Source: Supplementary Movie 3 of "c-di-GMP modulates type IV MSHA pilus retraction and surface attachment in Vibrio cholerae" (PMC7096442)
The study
The authors study the MSHA pilus, a type IV pilus that the bacterium Vibrio cholerae needs to attach to surfaces, and ask how the pilus behaves on living cells and what the signalling molecule c-di-GMP has to do with it.

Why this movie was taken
It is part of the first direct imaging of these pili. The cells (O1 El Tor strain A1552) carry a cysteine substitution in the major pilin (mshA T70C), so that a thiol-reactive Alexa Fluor maleimide dye can label the pili; the genotype is inferred from the text, as the movie legend does not give it. Labelled cells were placed on an agarose pad under a coverslip. Single panel: digitally filtered dye fluorescence, shown in green, over a bright-field image of the cell in grey. The green was filtered and contrast-adjusted to bring out pilus signal. One frame every 6 s for 10 min, 101 frames; no clock or scale bar is visible in the frames supplied.

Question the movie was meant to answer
What, if anything, do the labelled pili on the cell surface do over 10 minutes?

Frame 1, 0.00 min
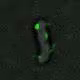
A single Vibrio cholerae cell, a slightly curved rod, carries labelled MshA pilin in several patches and thin filaments on its surface. MSHA pili are type IV pili, helical filaments of MshA that thread through an envelope-spanning machine and out through the outer-membrane secretin MshL. In type IV pili generally, an extension ATPase (here MshE, which binds c-di-GMP) adds pilins from the inner membrane at the filament's base. A retraction motor, typically PilT, can return them to that pool. Maleimide dye attached to the T70C cysteine marks exposed pilin, and labelled subunits can be recycled, so filaments could lengthen or shorten without losing the label. The movie tests whether these pili are static holdfasts or dynamic machines.

The strongest signal is a compact focus on one flank close to a pole, with a weaker elongated patch on the opposite flank, nearer midcell. These are probably short pili, pili lying along the envelope, or clustered pilin. Three thin projections also leave the cell sideways: one near the pole across from the bright focus, and one on each flank toward the far end, the longest reaching about a quarter of the cell length. These are probably single MSHA pili; in this strain background most labelled cells carry 4-6 short pili spread over the surface (PMC6762196). Filtering suppresses diffuse signal, so the dark cell body does not exclude a labelled membrane pool.

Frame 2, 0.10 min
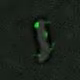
The cell shows no clear pilus extension or retraction in these first 6 s. The strong focus near the pole, the patch on the opposite flank, the thin filaments and the cell outline all shift together by a small amount, so the whole cell or the pad moved, and pilus motors need not have acted. The labelled sites keep their spacing, as expected if they are held in the envelope, although 6 s is too short to prove anchoring.

All three thin filaments keep about the same reach once this shift is allowed for. They carry far less dye than the clusters, as expected for single pili. The one near the pole looks more distinct now, but it was already there, and a change this small could come from focus or image processing. A real extension by MshE should lengthen it progressively over coming frames.

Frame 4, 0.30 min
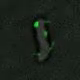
The pili appear to be at rest over these 12 s: no projection lengthens or shortens progressively. The thin one near the pole, across from the bright focus, keeps about the same reach, so the possible extension raised in the last note gains no support. The projections toward the far end also persist, and all of them drift with the cell, which favours real cell-attached filaments over noise.

On the flank below the midcell patch, a short streak and a spot at the cell edge now look more like one angled filament. The signal was faint between, so this is probably a thin pilus tilting or coming into focus, and not growth.

In other type IV pili, including V. cholerae competence pili, active motors typically move filaments by tenths of a micrometre per second, enough to add or remove a visible length in this time. The resolved pili are therefore probably paused, with neither motor driving sustained movement, although activity within the dense clusters could be hidden.

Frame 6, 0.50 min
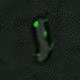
One pilus site on this cell has changed: the thin filament near the pole, across from the bright focus, gives way to a stubbier, broader and stronger labelled structure that sits slightly closer to the cell tip. The site holds still for the first 6 s and changes in the last 6 s, while the bright focus, the midcell patch and both filaments toward the far end keep their places. Cell drift therefore cannot explain it.

A shorter reach could mean partial retraction, with MshA returning to the inner membrane. Removing subunits at the base should not brighten what remains, however, so the filament may instead have tilted or curled, or a second pilus may be emerging beside it. The image texture also refreshes in this frame, so compression could exaggerate the jump and may have hidden small movements earlier, making the "paused" reading less certain. Motor-driven movement should continue in one direction from here.

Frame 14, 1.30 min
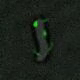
The MSHA pili stay extended over these 48 s, and what changes is mainly their angle. The filament on the far-end flank below the midcell patch alternates between a broken and a continuous line, clearest at 0.90 and strongest at 1.10 min, with a broken view between them. It returns to similar reach each time, about a quarter of the cell length, so it is probably one pilus swaying in and out of focus, not repeated extension and retraction. On the opposite flank, the filament stands straight out until the last 6 s, then slants toward the bright-focus pole while its base stays put. Pivoting about a fixed base fits a fairly stiff filament held by its envelope machine and pushed by thermal motion or drag.

The near-pole structure keeps its reach and looks thinner again, which weakens the partial-retraction idea and favours reorientation or compression for the earlier jump. The midcell patch gains a dim tail toward the far end from about 0.90 min, possibly a pilus settling along the envelope; slow growth is not excluded.

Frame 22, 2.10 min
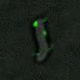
The MSHA pilus below the midcell patch begins to shorten, the first sign of motor activity on this cell. Until about 1.40 min it reaches a quarter of the cell length; it is visibly shorter by 1.50-1.70, and by 2.10 it has lost nearly a third of its reach at almost the same angle. Its dye signal falls by about the same fraction. PilT removing subunits at the base would reduce length and label together. Tilt out of focus is not excluded, but the earlier swaying always ended with the full reach restored, and this loss is progressive.

The other two filaments pivot without a lasting loss of length. On the bright-focus flank near the far end, the slanted pilus swings back to stand straight out between 1.40 and 1.60 min and holds that angle. Over the same 12 s the near-pole pilus tilts toward the cell tip with little change in reach. They move in opposite directions along the cell axis while the body stays put, so neither drift nor a uniform flow explains both; thermal motion or local contact with the agarose is likelier. Because they keep their label, bleaching does not explain the loss at the third.

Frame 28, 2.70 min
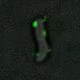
The MSHA pilus below the midcell patch keeps shortening, so retraction becomes the favoured reading. Between 2.10 and 2.20 min it swings from slanting toward the bright-focus pole to standing straight out, and loses about a quarter of its reach in the same step. It then draws in further, to a short stub by 2.60, with no clear change at 2.70. Its base stays put. Since about 1.40 it has lost roughly two thirds of its length and more than half of its dye signal, while the midcell patch dims much less and the opposite far-end pilus keeps its outer end, so bleaching cannot account for it. Loss of MshA subunits into the inner membrane fits better than tilt, although the filament could also have swung partly out of focus. Assuming a cell 2-3 µm long, it shortens at only about 5-7 nm per second, much slower than the fast pulls typical of other type IV pili.

The near-pole pilus rocks away from the cell tip and back with little change in reach. At 2.70 a new spot appears just beyond it, toward the cell tip, making it look forked. This could be a second pilus, a bent end or noise, since it appears only once.

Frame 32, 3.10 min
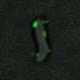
The pilus below the midcell patch stops shortening and rests as a stub, so retraction seems to have paused before completion. At 2.80 min its signal condenses briefly into a brighter spot at the cell edge, perhaps as the short filament tips toward the viewer or through image processing. From 2.90 to 3.10 the stub keeps about the same length and dye signal. A machine that has stopped removing MshA, with the remainder still held in the envelope, would look like this. Continuing bleaching would not leave it so steady.

The near-pole pilus clearly pivots: it slants toward the cell tip until 2.80, stands nearly straight out by 2.90-3.00, then holds that angle with similar reach, so its length has probably not changed. Its extra spot vanishes by 2.80, giving no support for a second pilus.

The opposite-flank pilus, broken into spots earlier, reads as a continuous line from 3.00 at about the same reach, probably coming into focus and not growing. The bright focus and midcell patch hold their places.

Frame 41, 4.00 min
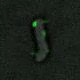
The pilus below the midcell patch finishes drawing in, after a rest of about a minute. Its stub stays a small spot of nearly constant signal from 3.20 to 3.70 min, then loses about half of that signal in 12 s and is flush with the cell edge by 3.90-4.00, with no re-extension. Shortening, pause and final loss suggest stepwise retraction, with PilT probably returning its MshA to the inner membrane in two bouts. The midcell patch also dims over this interval, so bleaching contributes, but it is gradual and does not explain a quick loss after a steady minute.

The near-pole pilus keeps its length and angle, and the opposite far-end pilus keeps its outer end in the same place. The machines therefore appear to be controlled separately, with one retracting while two hold.

On the opposite flank, the bright base of the pilus fades from about 3.60, and its outer end looks brighter at 4.00. That end has not moved farther out, and the image texture refreshes in this frame, so there is no sign of MshE-driven growth.

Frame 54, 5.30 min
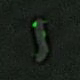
The MSHA pilus on the bright-focus flank near the far end swings and fades without being lost. Its outer end leaves its usual place at 4.10 min, and a faint slanted line toward the bright-focus pole shows at times, as it did at 1.30. The outer end is back at its old distance at 4.80 and again, dimly, at 5.10-5.30. A filament withdrawn by PilT would have to regrow to exactly the same reach, so pivoting about a fixed base, with the outer part slipping in and out of detection as the dye fades, is the simpler reading.

The pilus below the midcell patch does not re-emerge. Its site is smooth throughout, which fits completed retraction better than a brief swing out of focus. The near-pole pilus keeps nearly its full reach with only slight tilting, so the retraction stayed confined to one machine.

The bright focus turns from rounded to wedge-shaped while staying in place, perhaps as clustered pili rearrange, and the midcell patch persists but keeps dimming.

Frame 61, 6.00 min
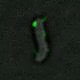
The near-pole MSHA pilus, now the clearest one left, keeps pivoting while its motors show no clear net extension or retraction. It stands nearly straight out at 5.30 min, leans toward the cell tip by 5.60-5.70, holds roughly that slant to 5.90, and looks broader and stronger at 6.00. Its sideways reach falls, but its length along the new slant is only slightly less, so a swing about an anchored base explains most of this better than PilT removing subunits. The brightening could mean the filament has moved into focus or that a second pilus overlaps it. The image texture also refreshes in this last frame, so the step may be partly compression.

The far-end pilus on the bright-focus flank shows its outer end faintly to about 5.50, then only its base. It has hidden its outer part this way before, so this does not show retraction. Nothing re-emerges below the midcell patch: MshE has not visibly rebuilt that pilus in about two minutes, as expected if retraction is followed by a pause. The bright focus stays put, and the midcell patch dims slightly, which bleaching could explain.

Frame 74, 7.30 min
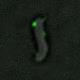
The far-end MSHA pilus on the bright-focus flank becomes visible again at its old reach, so it was still extended. Its outer end shows dimly from 6.10 to 6.60 min, at 6.80 and at 7.10-7.20, at the distance from the cell it held in the first minutes, and is absent between. Repeated retraction and regrowth to the same length would be an odd coincidence; a filament that pivots about a fixed machine, and carries less and less dye, explains it more simply.

The near-pole pilus dims and looks shortest around 6.40, recovers by about 7.00 and ends as a thin line slanting toward the cell tip, about as long as at 6.00. A brief tilt out of focus fits this well, though quick retraction and regrowth is possible. The broad, strong form seen at 6.00 is gone by 6.20, which argues against a second overlapping pilus.

Nothing emerges below the midcell patch, so that machine has been without resolvable extension for more than three minutes. The bright focus becomes rounder in place, and the midcell patch fades and looks more diffuse, probably from bleaching, although loss of surface pilin is not excluded.

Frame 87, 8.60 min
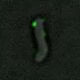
The near-pole MSHA pilus begins to lose visible length and signal. It holds its slant toward the cell tip with steady signal to about 7.70 min, then fades from 7.80, and by 8.40-8.60 its outer part is faint and the visible line clearly shorter; the broader look at 8.00 coincides with a refresh of the image texture. The bright focus and midcell patch fade less over the same time, so bleaching alone is not a good explanation. PilT may be removing subunits at the base, but this filament dimmed and recovered around 6.40, and a tilt out of focus remains as likely.

The far-end pilus on the bright-focus flank is down to a trace at the cell edge and its outer end is not seen. Nothing re-emerges below the midcell patch. MshE has therefore rebuilt no visible pilus there for over four minutes, though with so much dye signal lost, a thin new filament could go undetected. The bright focus and midcell patch stay in place, so most of the remaining surface label behaves as anchored pilin.

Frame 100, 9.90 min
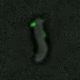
The bright focus near the pole, the most stable site so far, now reorients. Its long axis lies nearly along the cell at 8.60 min, tips gradually, and by 9.60-9.90 the focus projects outward from the flank. Its outer edge moves out about twice as far as its inner edge, so a short pilus or bundle swinging about an anchored base explains this better than a shift of the whole cluster. A short MshE-driven extension is still possible. This site is anchored, but its shape is not fixed.

The near-pole pilus is slightly clearer at 9.10-9.20, then continues to dim and ends as a short, faint line slanting toward the cell tip. The loss that began before 8.60 has therefore not reversed; slow retraction, tilt and bleaching all remain possible.

The far-end pilus on the bright-focus flank shows its outer end once more at 9.20-9.30, at its old reach, so at least part of it is still extended. The midcell patch sharpens slightly from 9.70, so focus as well as bleaching affects its signal. Nothing re-forms below the midcell patch. The movie thus shows mostly pivoting, one well-supported retraction and no convincing new assembly.

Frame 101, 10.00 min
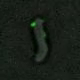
No MSHA pilus clearly extends or retracts in these last 6 s. The bright focus near the pole still projects outward from its flank, with its tip in the same place within ordinary flicker. The outward swing has therefore held for this step, with no continued movement to support MshE-driven growth. The near-pole pilus across from it is fainter and its outer end harder to follow, which continues its slow fading, but one 6 s step cannot say whether PilT is withdrawing it. The midcell patch stays on its flank, and nothing reappears below it.

Over 10 minutes the pili show clear pivoting about fixed bases, and one of them, below the midcell patch, shortens to nothing while its neighbours stay out. Retraction is the best explanation for that one. The far-end pilus on the bright-focus flank and the near-pole pilus only become too dim or short to follow, so their fate would need brighter filaments, or cells depleted of PilT after their pili were built, to settle.

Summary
The MSHA pilus is a type IV pilus, a helical MshA filament crossing the outer membrane through the secretin MshL. MshE adds pilins at its base; PilT returns them to the inner membrane. This cell carries labelled MshA in a bright near-pole focus, a midcell patch and at least three thin filaments, one near the pole and one on each flank toward the far end. For the first 1.40 min they pivot about fixed bases at similar length. The one below the midcell patch, at first a quarter of the cell length, then shortens steadily to a stub by about 2.60, rests for about a minute, and is drawn in flush by 4.00. It never returns. The opposite far-end filament swings and fades, but its outer end is still seen at its old reach at 4.80, 6.10-6.60 and briefly at 9.20-9.30. The near-pole filament keeps pivoting, then dims and shortens from about 7.80. The bright focus reorients outward between 8.60 and 9.90. No new pilus convincingly forms.

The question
Over 10 minutes the labelled MSHA pili do two things. They change angle about fixed bases: the near-pole filament stands nearly straight out at 3.10 min but slants toward the cell tip at 7.30. And one of them retracts: the filament below the midcell patch is long at 1.30, about a third shorter at 2.10, a stub at 3.10 and gone at 4.00. Length and dye signal fall together, while the neighbouring sites lose far less signal, so bleaching does not explain it. PilT-driven retraction is the favoured reading; tilt and filtering could still contribute, and the motor itself is not seen. Extension is not shown here. One cell cannot show how common this is, or what c-di-GMP does.

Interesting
First, one pilus retracts while two others stay out for minutes. Each machine may switch separately, or the others may be stuck to the agarose. I am fairly sure of the difference, not its cause. A *pilT* deletion is a poor test, since it leaves most cells without MSHA pili; PilT depleted after the pili are built is better, because such pili then stay out (PMC9815625). Repeated imaging can itself trigger MSHA retraction, although strain A1552 is less sensitive (PMC9815625), so varying the exposure would show whether the light caused it.

Second, the retraction is slow and stepwise: about 5-7 nm per second if the cell is 2-3 µm long, then a rest of about a minute, then the last stub goes. In another movie of the same study a longer pilus disappears within about 20 s. The motor may be slipping or working against a load, or the filament may be partly held by the agarose. My confidence in the pause is moderate, in its cause low. Brighter cells imaged with tagged PilT and MshE would test whether PilT leaves the base during the rest.

Third, the bright focus keeps its place yet swings outward late. It may be a bundle of short pili anchored at clustered machines. The reorientation is fairly clear; the bundle is a guess. Super-resolution imaging with tagged MshL would test it.

